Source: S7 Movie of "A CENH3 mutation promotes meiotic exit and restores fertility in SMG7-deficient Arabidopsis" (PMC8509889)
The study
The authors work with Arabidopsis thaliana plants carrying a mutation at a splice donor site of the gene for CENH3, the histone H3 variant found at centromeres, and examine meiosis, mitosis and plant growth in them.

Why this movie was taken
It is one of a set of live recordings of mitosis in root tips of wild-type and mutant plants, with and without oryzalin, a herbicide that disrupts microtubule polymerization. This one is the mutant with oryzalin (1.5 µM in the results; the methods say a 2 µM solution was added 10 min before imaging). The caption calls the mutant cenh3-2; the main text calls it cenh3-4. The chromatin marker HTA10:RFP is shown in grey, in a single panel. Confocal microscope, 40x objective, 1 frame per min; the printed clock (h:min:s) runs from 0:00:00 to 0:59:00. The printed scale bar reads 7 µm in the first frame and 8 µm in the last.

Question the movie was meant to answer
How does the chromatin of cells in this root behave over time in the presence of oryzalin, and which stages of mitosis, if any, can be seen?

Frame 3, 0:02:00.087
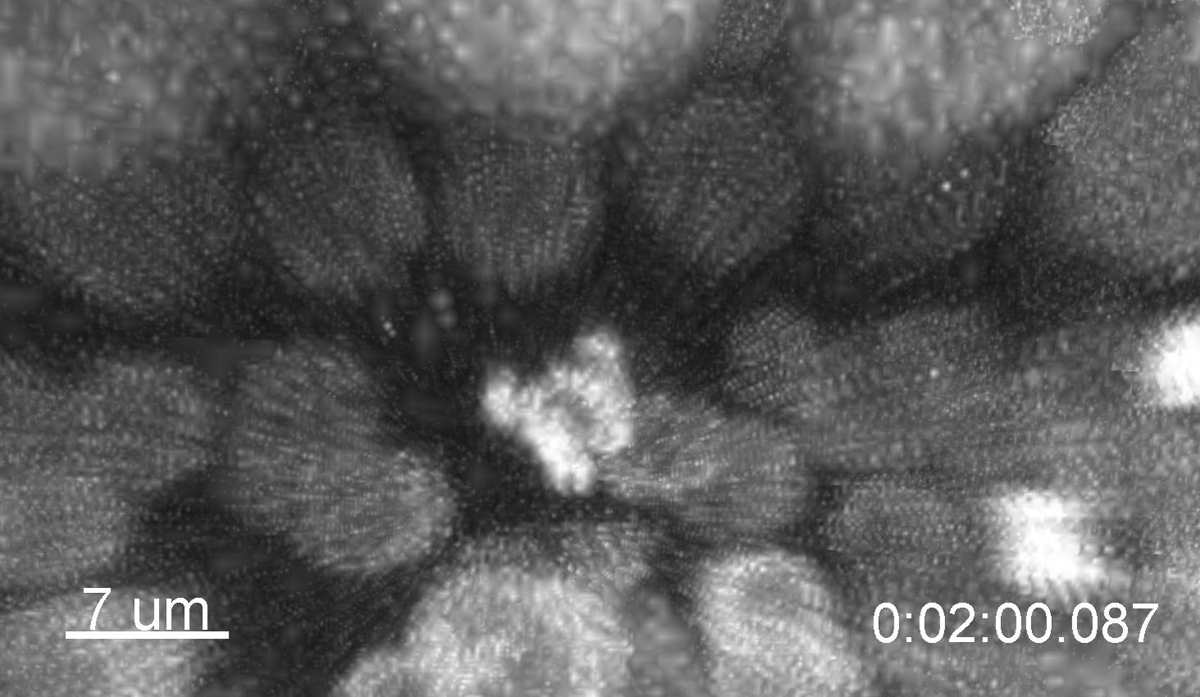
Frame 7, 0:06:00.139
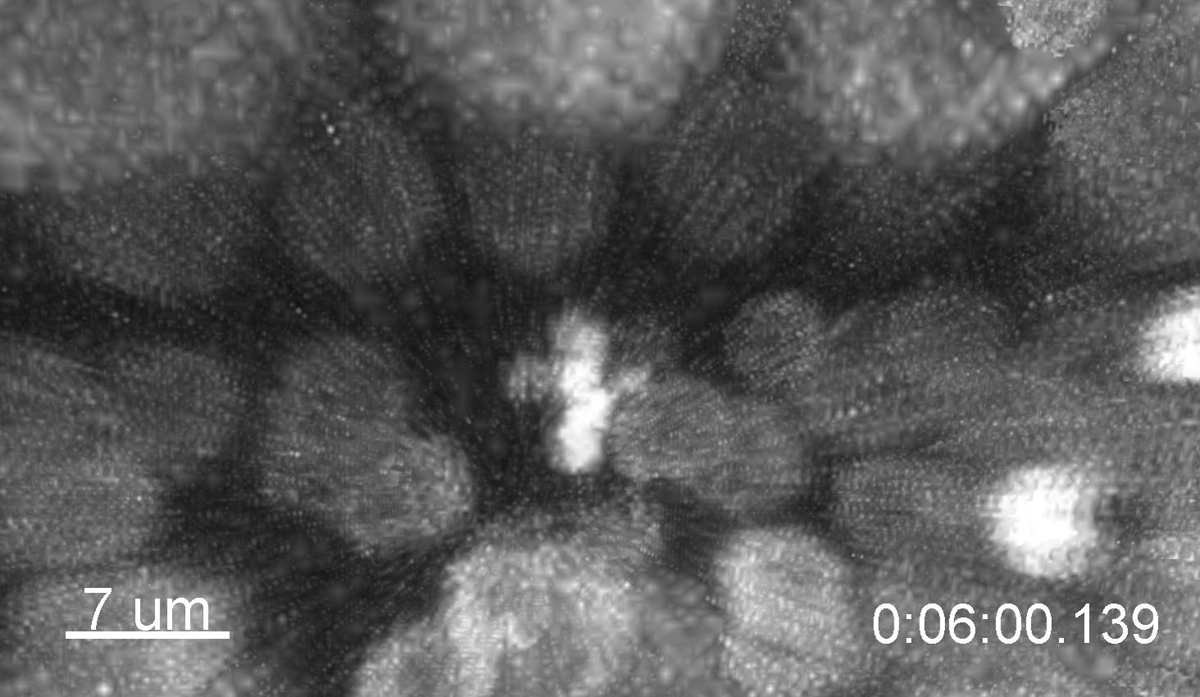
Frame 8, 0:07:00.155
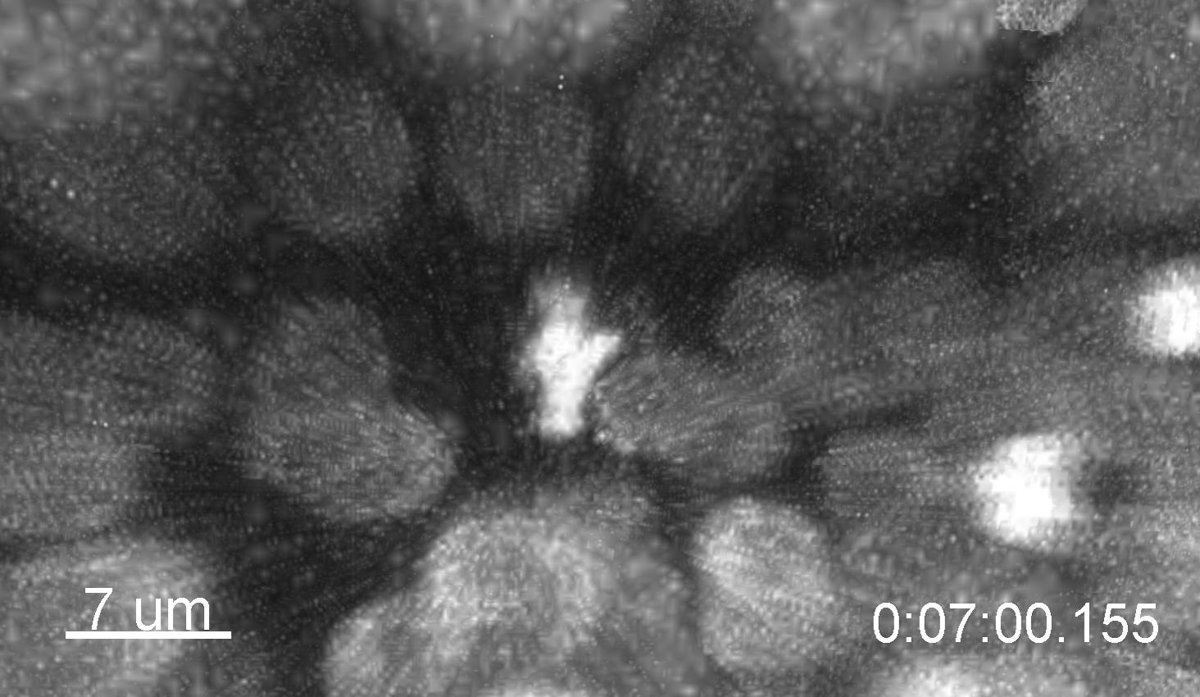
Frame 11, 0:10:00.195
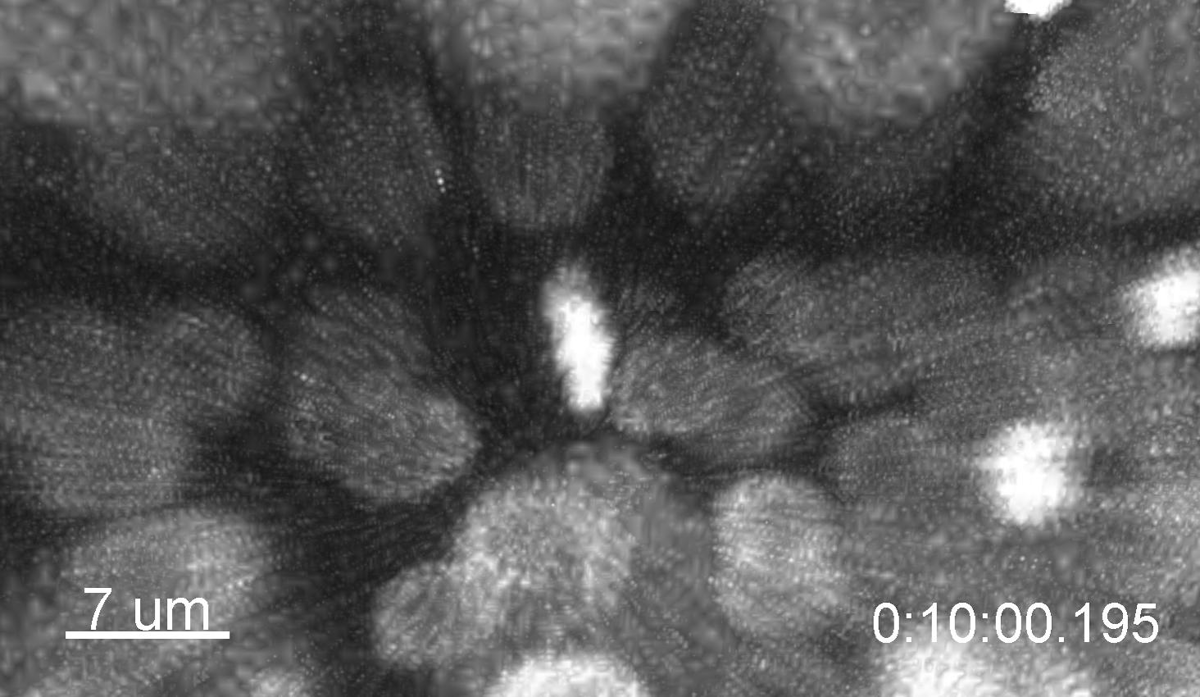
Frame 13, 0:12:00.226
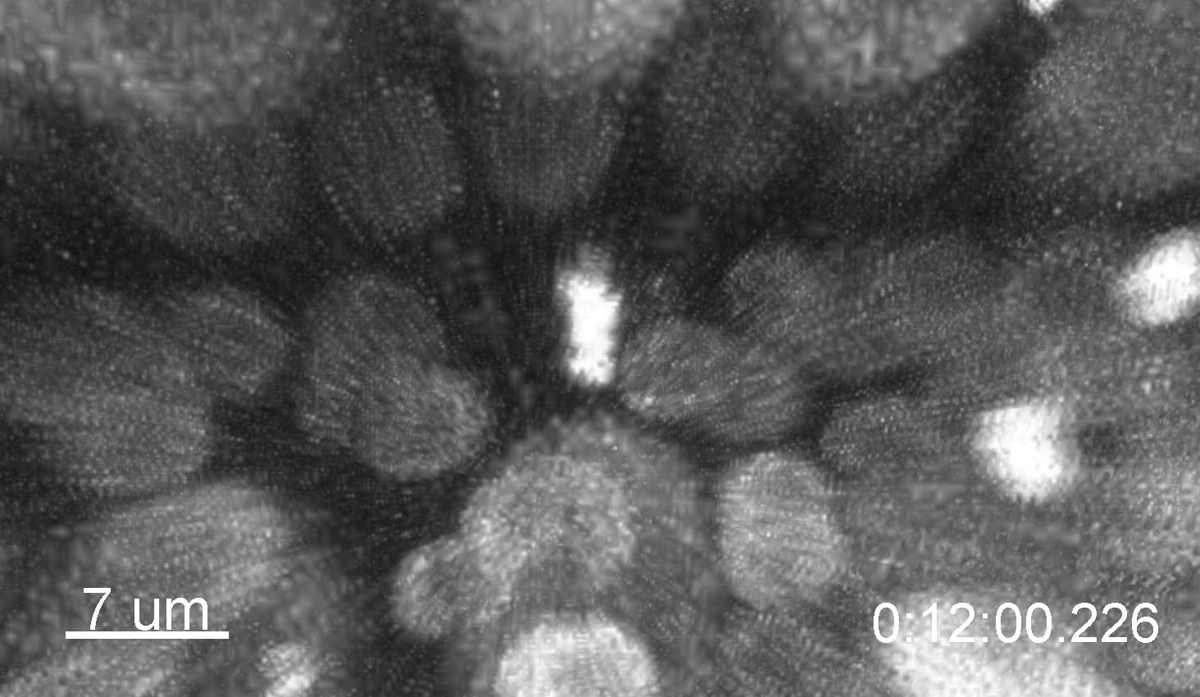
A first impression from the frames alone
Chromosomes align into a compact plate in oryzalin, but no anaphase follows in about 57 min. The frames show condensation, loss of the nuclear outline by 2 min, a compact plate by 8 min, and no two matching chromatin sets moving apart by 59 min. The companion cells described in the notes reached anaphase about 11 min (wild type), 14 min (wild type with oryzalin) and 16 min (untreated mutant) after breakdown. It is established that unattached or tensionless kinetochores can hold the checkpoint on. Inference: low CENH3 and weakened microtubules act together, so that attachments suffice for alignment but not for satisfying the checkpoint or for separation. One cell per condition cannot establish this.

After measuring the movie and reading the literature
Drug-treated mutant chromosomes line up but never separate
In one filmed root cell short of the centromere histone and given a weak dose of a microtubule drug, the chromosomes line up for about 18 minutes, then lose the line-up and stay condensed without separating by the end of the hour; the paper itself reports this arrest, although its table says no such plate formed.

What cannot be tested comes first: this movie shows chromatin only, so the checkpoint, the spindle and kinetochore tension are unseen, and there is one mutant-plus-oryzalin movie with one trackable cell.

In that cell (1 of 1) the first reader was right about the core event. The nuclear outline is gone by frame 3, stray chromosomes join, and a compact plate stands at frame 9. Its aspect ratio is 1.8-2.8 through frame 27, with brief irregularities at frames 17, 20 and 23. It is about as thin as the plate in the oryzalin-treated wild-type cell in that cell's best frames, and thinner than the untreated mutant's, within scale-bar rounding. 

The description needs one correction: the plate does not last. It kinks at 27 min and from 33 min fans out and turns, leaving an irregular mass for the last half hour. That mass remains condensed. Against fixed interphase regions it is flat to about 12% dimmer, while control chromatin loses more than half its relative brightness within about 16 min of anaphase. No matching sets move apart. A two-mass detector gives lasting signals in all three control divisions; in S7 it gives only isolated spikes (frames 32 and 49) and an irregular later trace. It also fires on stray chromosomes in S6 before anaphase, so the images carry the claim. A pale ring at frame 28 lies where a dim nucleus overlapped, and is more likely a neighbour than lost chromosomes; this is inference.

The joint action of low CENH3 and weak microtubules is supported by the paper's counts: anaphase in 14 of 14 untreated mutant cells, 13 of 14 treated wild-type cells and 0 of 12 treated mutant cells. That answers the one-cell worry. Checkpoint action is likely but untested. 'Sufficient for alignment' holds briefly in this cell, and the authors' 12 of 12 'no metaphase' score speaks against it in general. Continued drug uptake could also break up the plate.

The source reports the arrest in plain words, citing this movie, and Fig 9D appears to show this cell, plate included. What remains is a mismatch between the legend's 'none formed a metaphase plate' and the 9 min panel, mostly reconciled by the text's word 'stable'. A reviewer questioned the legend; the reply changed wording only. Nearest relatives elsewhere are plant plates held by proteasome block and human plates that scatter after long arrest. The finding is real and already reported. The residue is an 18 min plate in one cell; timing plates in the remaining scored cells with a tubulin marker would show whether it matters.

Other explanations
1. Slippage or exit without segregation within the hour: seen against, chromatin brightness stays flat to about 12% lower against fixed interphase regions, while controls fall by more than half; exit after 59 min is untested. About 0.07. 
2. Cohesion fatigue after a held plate: breakup at 27-34 min resembles scattering (PMC3149067), but there suppressing microtubule dynamics reduces scattering, and sister chromatids are not resolved here. Untested; about 0.12 as the cause of the breakup. 
3. Continuing oryzalin uptake dissolving the spindle after the plate forms: fits an early tidy plate then disorder; untested, no tubulin channel or drug kinetics. About 0.4 as the cause of the breakup; compatible with the main explanation. 
4. Light damage or a dying root: the field dims and further condensed bodies appear at left (frame 36-37) and right (after frame 52), and two bright bodies at right never divide; their identity is unknown. Against: one wild-type oryzalin cell filmed at the same interval divides, and 12 of 12 scored mutant cells arrest. About 0.1. 
5. Projection overlap: the pale satellite from frame 28 lies where a dim overlapping nucleus had been, and central signal rises 22-25% in that minute, so a neighbour condensing is more likely (about 0.65) than chromatin leaving the plate. This may add to the apparent disorder; it does not create or hide a plain anaphase.

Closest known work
Nearest opened: PMC8509889 (the source): same cell, same arrest, 12 of 12 cells, same two-factor logic. Left as new: only the duration of the plate (about 18 min) and the order plate-then-disorder in this one cell, against the label prometaphase / no plate. 
PMC12526889 (opened at passages): Arabidopsis kinetochore and checkpoint map; cites Komaki and Schnittger 2017 (not opened) for continuous stress shutting off the checkpoint and giving mitosis without nuclear division. No CENH3 reduction in the passages read. 
PMC2728542 (opened at passages): Arabidopsis BUBR1, BUB3.1 and MAD2 at all kinetochores of aligned chromosomes in MG132-arrested tobacco cells; a held plant plate, but by proteasome block. 
PMC3149067 (opened at passages): held human plates later scatter through partial cohesion loss; similar order, different organism and cause.

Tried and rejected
Late anaphase or slippage: not supported by images, detector persistence or condensation. Mass budget to decide whether chromatin leaves the plate: signal rises 22-25% at frame 28, but overlap and near-saturation leave it undecided. First shape script picked the nucleus below in some frames; replaced by a tracked one. Field-percentile reference overstates condensation in main and is unreliable in S5 (changing zoom); the fixed-region values of a check are given beside it. S4 detector follows one daughter after frame 30. In the searches run no other CENH3-reduction plus oryzalin study appeared; this covers openly licensed titles and abstracts only.

